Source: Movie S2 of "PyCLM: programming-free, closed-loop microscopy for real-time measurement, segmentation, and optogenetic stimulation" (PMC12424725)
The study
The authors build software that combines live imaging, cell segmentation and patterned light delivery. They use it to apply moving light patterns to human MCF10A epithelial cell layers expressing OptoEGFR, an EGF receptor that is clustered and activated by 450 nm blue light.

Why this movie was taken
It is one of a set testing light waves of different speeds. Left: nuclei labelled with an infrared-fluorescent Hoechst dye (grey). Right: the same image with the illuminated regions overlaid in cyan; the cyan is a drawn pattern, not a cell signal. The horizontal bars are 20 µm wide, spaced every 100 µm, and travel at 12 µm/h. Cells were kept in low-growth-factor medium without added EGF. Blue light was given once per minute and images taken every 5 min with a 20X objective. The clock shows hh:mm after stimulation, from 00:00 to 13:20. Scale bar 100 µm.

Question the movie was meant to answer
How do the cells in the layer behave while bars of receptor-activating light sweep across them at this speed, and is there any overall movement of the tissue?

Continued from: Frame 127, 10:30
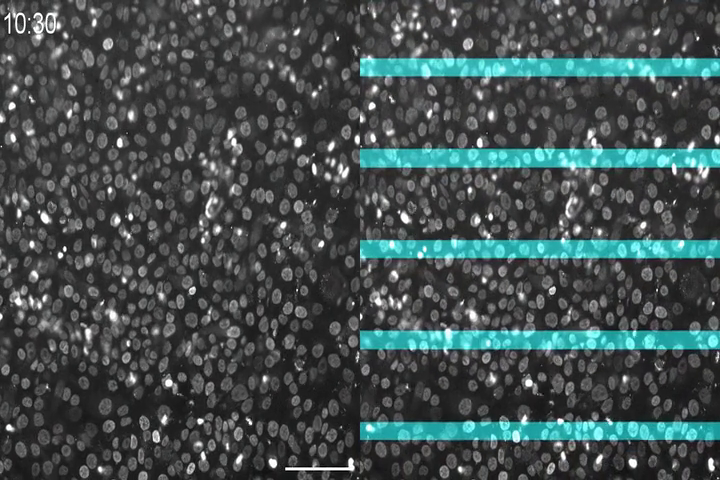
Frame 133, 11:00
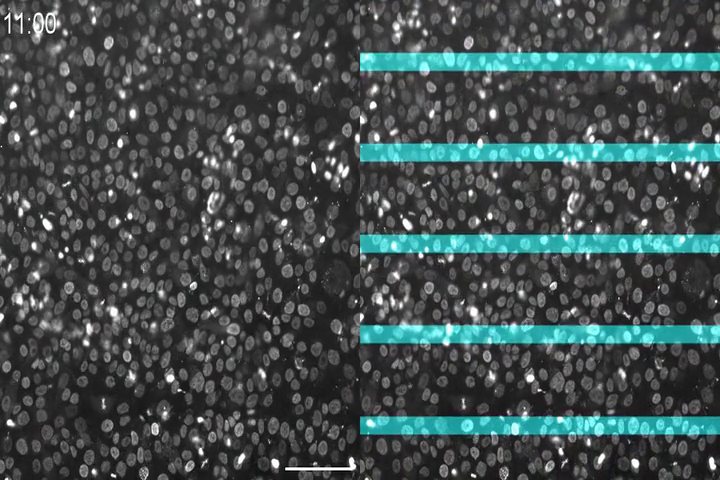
The sheet keeps creeping with the wave while fresh cells enter mitosis, so slow flow and turnover continue together. The bars advance about 6 µm and the median nucleus about 2 µm, with lit nuclei gaining slightly more. The bright, probably loose bodies at the right edge advance only about 1 µm and a few elsewhere slip backward, weakening pure stage drift as an explanation and favouring traction among the attached cells.

Just ahead of the fourth bar, a nucleus mottled at 10:50 holds a short, slightly irregular chromatin bar by 11:00, probably a metaphase plate. Another bar, flared at its ends, forms just ahead of the trailing bar after a mottled stage at 10:50 to 10:55. A third plate has stood between the second and third bars since 10:50. Because cells drift with the sheet, the first was probably last lit nearly ten hours ago, and the second had little light, if any, so renewed light did not trigger these two divisions.

The looped Hoechst structure persists, and the broad speckled body still occupies the nucleus-poor patch, supporting cover by a large, flat cell.

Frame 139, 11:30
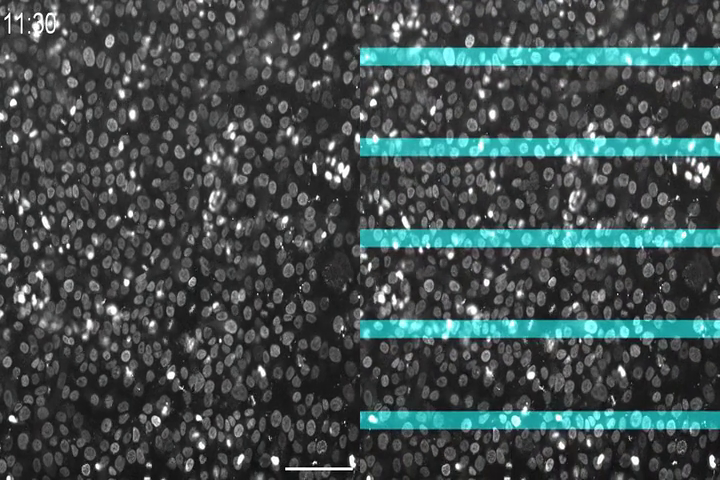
The sheet is completing several divisions while it creeps with the wave. The bars advance about 6 µm and the median nucleus about 2 µm, lit nuclei slightly more, so the slow flow continues unchanged.

The flared chromatin bar ahead of the trailing bar was a mitosis: it splits into two parallel masses by 11:10, which move apart by 11:15 and fade by 11:30, fitting anaphase and then decondensation. The plate noted ahead of the fourth bar at 11:00 also splits, at 11:15, into two masses that drift apart. Just behind the third bar, a plate clear at 11:10 becomes two masses by 11:20. Ahead of the fourth bar, another mottled nucleus forms a rosette at 11:15 and a narrow plate by 11:25, as spindle microtubules align its chromosomes.

Allowing for their drift with the sheet, the cell behind the third bar left the light about three hours ago, whereas those just ahead of a bar were last lit ten hours ago or more, if at all. Divisions at such different light histories argue against each bar synchronizing mitosis, although these few cells cannot exclude a modest effect on cycle timing.

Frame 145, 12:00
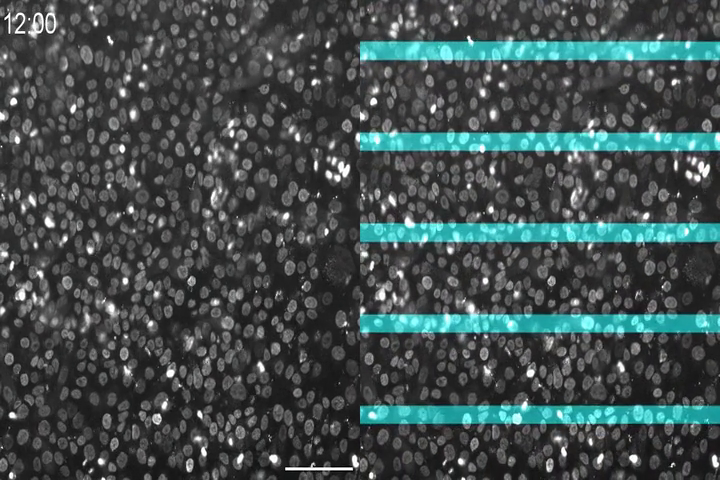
The sheet keeps creeping with the wave while cells go on dividing. The bars advance about 6 µm and the median nucleus about 2 µm, with more than four in five going forward and lit nuclei gaining slightly more. They crowd only faintly around the light, as expected if the bars pass through a junction-coupled layer rather than push it along. Many also slip slightly sideways.

In the gap between the two trailing bars, a plate parts into two masses by about 11:45 and these fade by 12:00, fitting anaphase followed by decondensation. The narrow plate just ahead of the fourth bar splits at about 11:35, and two separate masses are visible by 11:40 to 11:50.

Two divisions touch the first full bar. Inside it, a nucleus mottled at 11:35 forms a plate by 11:40 to 11:45, and its two masses separate across the bar's trailing edge by 11:55 to 12:00. At the leading edge, an oval nucleus at 11:30 has become a compact, bright chromatin bar by 12:00, probably a metaphase plate. The light was only just reaching this second cell, so it probably entered mitosis independently of this pass.

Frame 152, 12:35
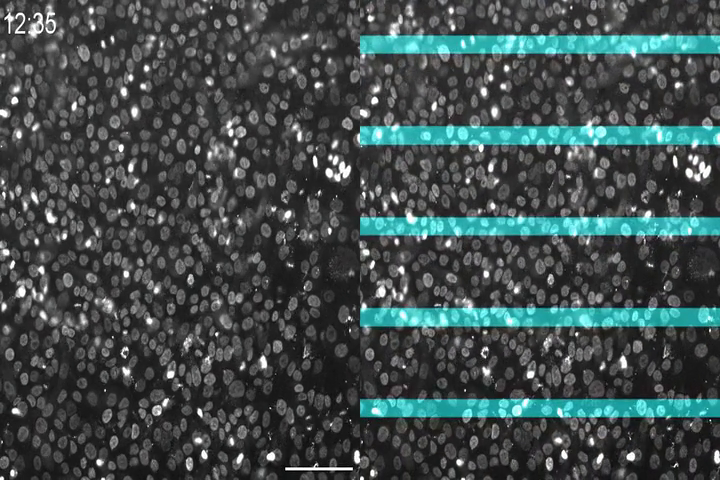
The sheet is in a busy spell of mitosis while its wave-directed creep stays slow. The bars advance about 7 µm and the median nucleus about 2.3 µm, with lit nuclei gaining about 3 µm.

In the sparser dark gap between the third and fourth bars, one cell holds a narrow metaphase plate from about 12:05, which splits into two parallel masses by 12:30 and fades by 12:35, fitting anaphase. A neighbour's chromatin forms a rosette at 12:20, then gathers into a short bar by 12:25 to 12:30 as its spindle probably aligns the chromosomes. In the next gap back, another plate at 12:15 to 12:20 has split by 12:25, and a mottled nucleus opens into a bright ring by 12:35, either prometaphase or early apoptosis. At the leading edge of the trailing bar, a plate at 12:10 parts at 12:25, and just behind that bar another parts at 12:35. Allowing for drift with the sheet, these cells range from lit now to last lit roughly eight hours ago, again arguing against tight synchronization by the bars.

The looped Hoechst structure between the second and third bars dims, probably through breakdown or loss from the focal plane.

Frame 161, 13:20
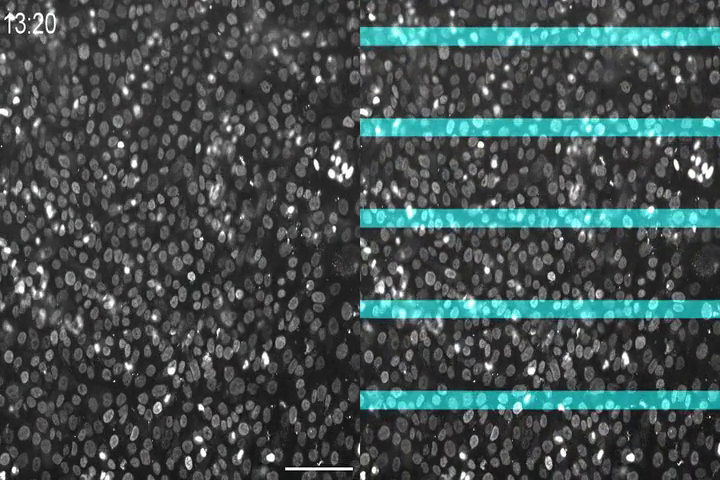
The sheet ends as it has run for hours: creeping with the wave while its cells divide. The bars advance about 9 µm and the median nucleus about 2.4 µm, somewhat slower than before, with lit nuclei gaining about 3.6 µm. Over the movie the wave travels about 160 µm and the sheet follows by roughly 60 µm, with only slight gathering of cells around the bars. Transient receptor activation therefore probably supplies a weak forward bias that junctions share across the layer. This movie has no unlit control, so some spontaneous flow could still contribute.

One division is under way in the light. Inside the trailing bar, a mottled nucleus at 12:50 becomes a metaphase plate by 12:55 to 13:00, and the plate is still present at 13:20, so it has not yet been seen to divide. In the gap ahead, the bright ring condenses into a compact mass by 13:00 and two nuclei lie side by side in its place by 13:10, so it was a prometaphase, not apoptosis. Ahead of the fourth bar, the anaphase pair gives way to what are probably two small daughter nuclei.

The looped Hoechst structure sharpens again, so its earlier dimming was probably a focal change, not breakdown.

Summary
In this confluent MCF10A sheet, junctions couple cells mechanically, and blue light clusters OptoEGFR in place of ligand. Each bar should briefly activate the cells it crosses, raising Erk and PI3K signalling and biasing protrusion and traction, although none of these was imaged.

For the first half hour the layer has no net movement. From about 00:30 it starts to follow the wave, and by 01:00 it flows at about 5 µm/h, peaking near 6.5 µm/h at 02:20 to 02:50. The flow then stays at 3 to 6 µm/h to the end, with 77 to 92% of nuclei moving forward in each interval. In all, the sheet moves about 60 µm while the wave travels 160 µm.

Speed rises and falls with the bars: nuclei move fastest, about 5 to 8 µm/h, from the bar's centre to just behind it, and slowest, about 3 to 5 µm/h, in mid-gap. After the first hours nuclei are also roughly a tenth denser around the bars' trailing half, too little to see by eye. Cells divide and die throughout, and the sheet stays intact.

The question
Answered for this movie: the tissue moves as a whole in the wave's direction, at just over a third of the bar speed on average and about half at best. The bars therefore overtake the cells, which are lit transiently but for longer than stationary cells would be. Dark cells move too, as expected if junctions share the pull, but the speed peak travelling with the bars ties part of the movement to the light. Stage drift is unlikely: the bright loose cells at the right edge move only a few micrometres after 10:30 while the median bright landmark gains about 9 µm. The companion movies support this. Under the same bars moving at 50 µm/h, the sheet gains only about 3 µm, nearly all in the first three hours, and around a fixed lit disc nuclei inside it double while those outside rise by under half. A dark or reversed-wave control would still be needed to measure any spontaneous flow.

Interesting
The speed and density peaks sit about 9 µm behind the bar centre, equivalent to a lag of about 45 minutes at this wave speed. If cells move toward light and respond slowly, a slow wave would give them time to follow and a fast one would not, as the 50 µm/h movie suggests. Confidence is moderate. An Erk biosensor with traction microscopy, at intermediate wave speeds, would test it.

A very broad, faint, speckled body in the sparse patch at the right stays between the same two bars from about 03:50 to 13:20, travelling at about 10 µm/h, twice the sheet's average. It may be the nucleus of a large, flat cell dragged or migrating with its neighbours, which also move fast there. Confidence in the motion is good, in its identity low. Membrane labelling would help.

Mitoses run at a roughly steady rate, about five to seven clear figures per two hours from 02:00 to 12:00, perhaps more in the last 80 minutes, but only one stands out in the first two hours. They occur in cells lit at the moment, lit hours earlier, or probably never lit, so no bar synchronizes them; a general effect of stimulation on cycling is possible. Confidence is low. A FUCCI reporter in lit and dark sheets would help.

Apoptotic-looking fragmentation occurred in dark gaps, but dying cells were present at the start. In other work on starved MCF10A sheets, Erk/Akt waves around dying cells, carried by EGFR signalling, protect neighbours for 3 to 4 hours [PMC11308913], so imposed EGFR pulses might do the same. Confidence in a link to light is low. A caspase reporter with an Erk biosensor, mapped against time since illumination, would test it.

